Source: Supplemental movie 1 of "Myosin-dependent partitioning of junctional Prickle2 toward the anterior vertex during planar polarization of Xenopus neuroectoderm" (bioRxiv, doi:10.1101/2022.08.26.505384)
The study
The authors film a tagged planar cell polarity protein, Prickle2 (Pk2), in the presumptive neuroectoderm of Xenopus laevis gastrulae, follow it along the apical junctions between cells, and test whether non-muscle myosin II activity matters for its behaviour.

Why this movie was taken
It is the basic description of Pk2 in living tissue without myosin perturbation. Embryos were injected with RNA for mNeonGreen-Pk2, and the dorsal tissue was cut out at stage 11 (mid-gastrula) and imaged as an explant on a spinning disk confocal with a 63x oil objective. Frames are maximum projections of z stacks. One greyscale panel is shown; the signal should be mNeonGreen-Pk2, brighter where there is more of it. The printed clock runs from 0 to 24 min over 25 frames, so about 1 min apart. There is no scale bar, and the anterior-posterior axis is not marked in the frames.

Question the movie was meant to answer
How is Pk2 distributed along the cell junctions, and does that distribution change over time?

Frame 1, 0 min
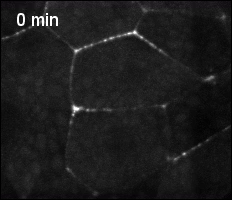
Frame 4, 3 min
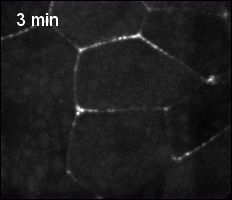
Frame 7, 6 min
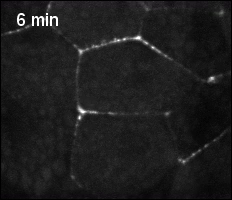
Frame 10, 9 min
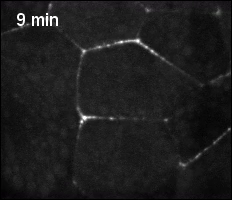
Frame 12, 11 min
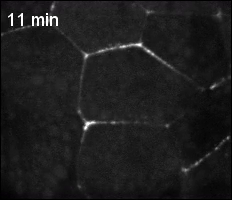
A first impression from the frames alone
The vertex seems to slide relative to junction-bound Pk2, with length lost on one junction and gained on the next, both right beside it. Seen: the outer Pk2 patch on the opposite junction ends about 45% closer to this vertex while its distance to the far vertex barely changes. The lateral junction gains nearly all its length between the punctum and the same vertex. Both length changes are therefore confined to the material touching one vertex, while farther junction segments act as almost fixed rulers. Inference: this fits a vertex that slides or reels in one junction and lays out another, better than whole-junction contraction or uniform stretching. Pk2 enrichment at the vertex could then arise partly because clusters are swept up as the junction is consumed. Independent vertex sliding has been described in other epithelia; whether it gathers polarity proteins is open here.

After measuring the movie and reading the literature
Cell corner remodels the boundaries it joins
In one frog embryo cell sheet, a corner where cells meet moves along a boundary while Prickle2 spots approach it on two boundaries and it pulls away from a spot on a third, but the spots elsewhere also move, so they are not fixed rulers.

Two limits come first. This is one event at one vertex, with no membrane channel. And the check on the 'fixed rulers' came out against them: within both far segments, fainter Pk2 marks move.

When epithelial cells rearrange, a boundary can shorten along its length or at its end. Prickle2 (Pk2) spots can help tell these apart, if they stay with the junction.

What is seen: on the central cell's lower side, the distance from the bright vertex to the outer Pk2 patch falls by 41% (up to 63% with other ways of placing the vertex), while patch to far end stays near 56 px. Uniform shrinkage is excluded there. On the lateral junction, a spot separates from the vertex around frames 9-10; the gap grows 11 to 38 px while the spot stays 58 px from the upper end. Before frame 8 there is little change.

But 58 px is a sum. Two marks above the spot drift toward it at 0.5-0.6 px/min, and patches on the opposite junction shift by 6 px. So the far segments are constant only overall.

On the third junction, which the first reader did not measure, 3 of 3 tracks are overtaken by the vertex, measured along the left boundary: marks move 0.35-0.77 px/min, the vertex 1.0-1.7. That supports passage along the neighbour for roughly 54-73% of the travel; the rest is lengthening. The lower junction does not shorten overall, so total length is not conserved as in Drosophila.

A strong rival remains. The stationary spot sits at a sharp 32-44 degree kink, and marks move toward it as if it were a vertex. It may be one: a four-way vertex opening up, with a dim junction on the left. A faint ridge there overlaps a granule, so this is open.

Does the vertex gather Pk2? The patch is compacted with roughly constant total signal, but the vertex shows no lasting gain.

A comparison junction at the top also loses length mostly at one end: 6 of 6 tracks near that end. Movie 2 shows no such event, but is a weak test.

The source paper plots this junction and vertex (Fig. 1C, C') and concludes that junction material is added or removed near vertices (Fig. 5F). It does not link loss and gain around one vertex. Vertex sliding is known. What is left is one new example. A membrane marker would settle the cell layout; photoconverted membrane or cadherin marks would settle the ruler question.

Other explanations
(a) Opening of a four-way vertex, with P a second vertex on a dim junction to the left (about 55%; compatible with V sliding on the lower-left cell). FOR: sharp persistent 32-44 degree kink at P; flat phase then abrupt onset; marks above P move toward P as marks elsewhere move toward vertices; leftward ridge at P above 99% of 209 nearby points. AGAINST: the ridge ends by about 23 px and overlaps a co-moving granule; known dim junctions gave 3.8-6.2 against 2.3-3.6 at P.
(b) Insertion and removal of junction near the vertex without passage along the neighbour (about 35% as the main cause; certainly contributes). FOR: 27-46% of travel is lengthening; lower junction keeps its length. AGAINST: lower marks overtaken, 3 of 3.
(c) Pk2 clusters moving relative to the membrane (about 20% as a major part). FOR: marks shift inside both supposedly fixed segments. AGAINST: the authors' ZO-1 patches move with Pk2 (Fig. 6C), though at other junctions.
(d) Uniform strain: rejected for the opposite junction and for P, but the upper lateral mark moves just as uniform stretch predicts (0.52 against 0.50), so not excluded for that mark alone.
(e) Drift, focus or tilt (about 5%): opposite signs on adjacent junctions argue against; R is dim and poorly focused.

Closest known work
Nearest: PMC6037471 (Vanderleest 2018, passages opened): Drosophila vertices slide along cell peripheries; one interface shortens, its neighbour lengthens, total conserved. Same: loss and gain around one vertex. Differs: frog, PCP puncta as marks, total left-boundary length not conserved.
PMC8887740 (Nestor-Bergmann 2022, passages opened): model where cortex slips past vertices; no PCP protein.
PMC8205493 (Huebner 2021, passages opened): one active vertex dominates shortening in Xenopus mesenchyme; no puncta as rulers in passages read.
PMC6115189 (Butler and Wallingford 2018, passages opened): Pk2 enriched at shrinking, depleted from elongating junctions, with T1 transitions in Xenopus; whole-junction means excluding vertices.
PMC5703647 (abstract opening only): junction fluctuations and neighbour exchange.
Left as new: one example in which Pk2 spots show loss on two junctions and gain on a third at one vertex.

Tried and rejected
Rigid far segments: failed in 2 of 2 junctions. Uniform contraction of the opposite junction: rejected. Hidden junction at P: inconclusive; a granule lies on the ridge and optical flow was too smoothed. Ridge at V in frames 1-7 peaked at 220 degrees (4.7), probably glare, not interpretable. Vertex Pk2 budget: no lasting gain. Fixed-box bleaching reference failed (junction drifted); path mean along the top junction 121 to 118. Movie 2 kymographs had failed traces.

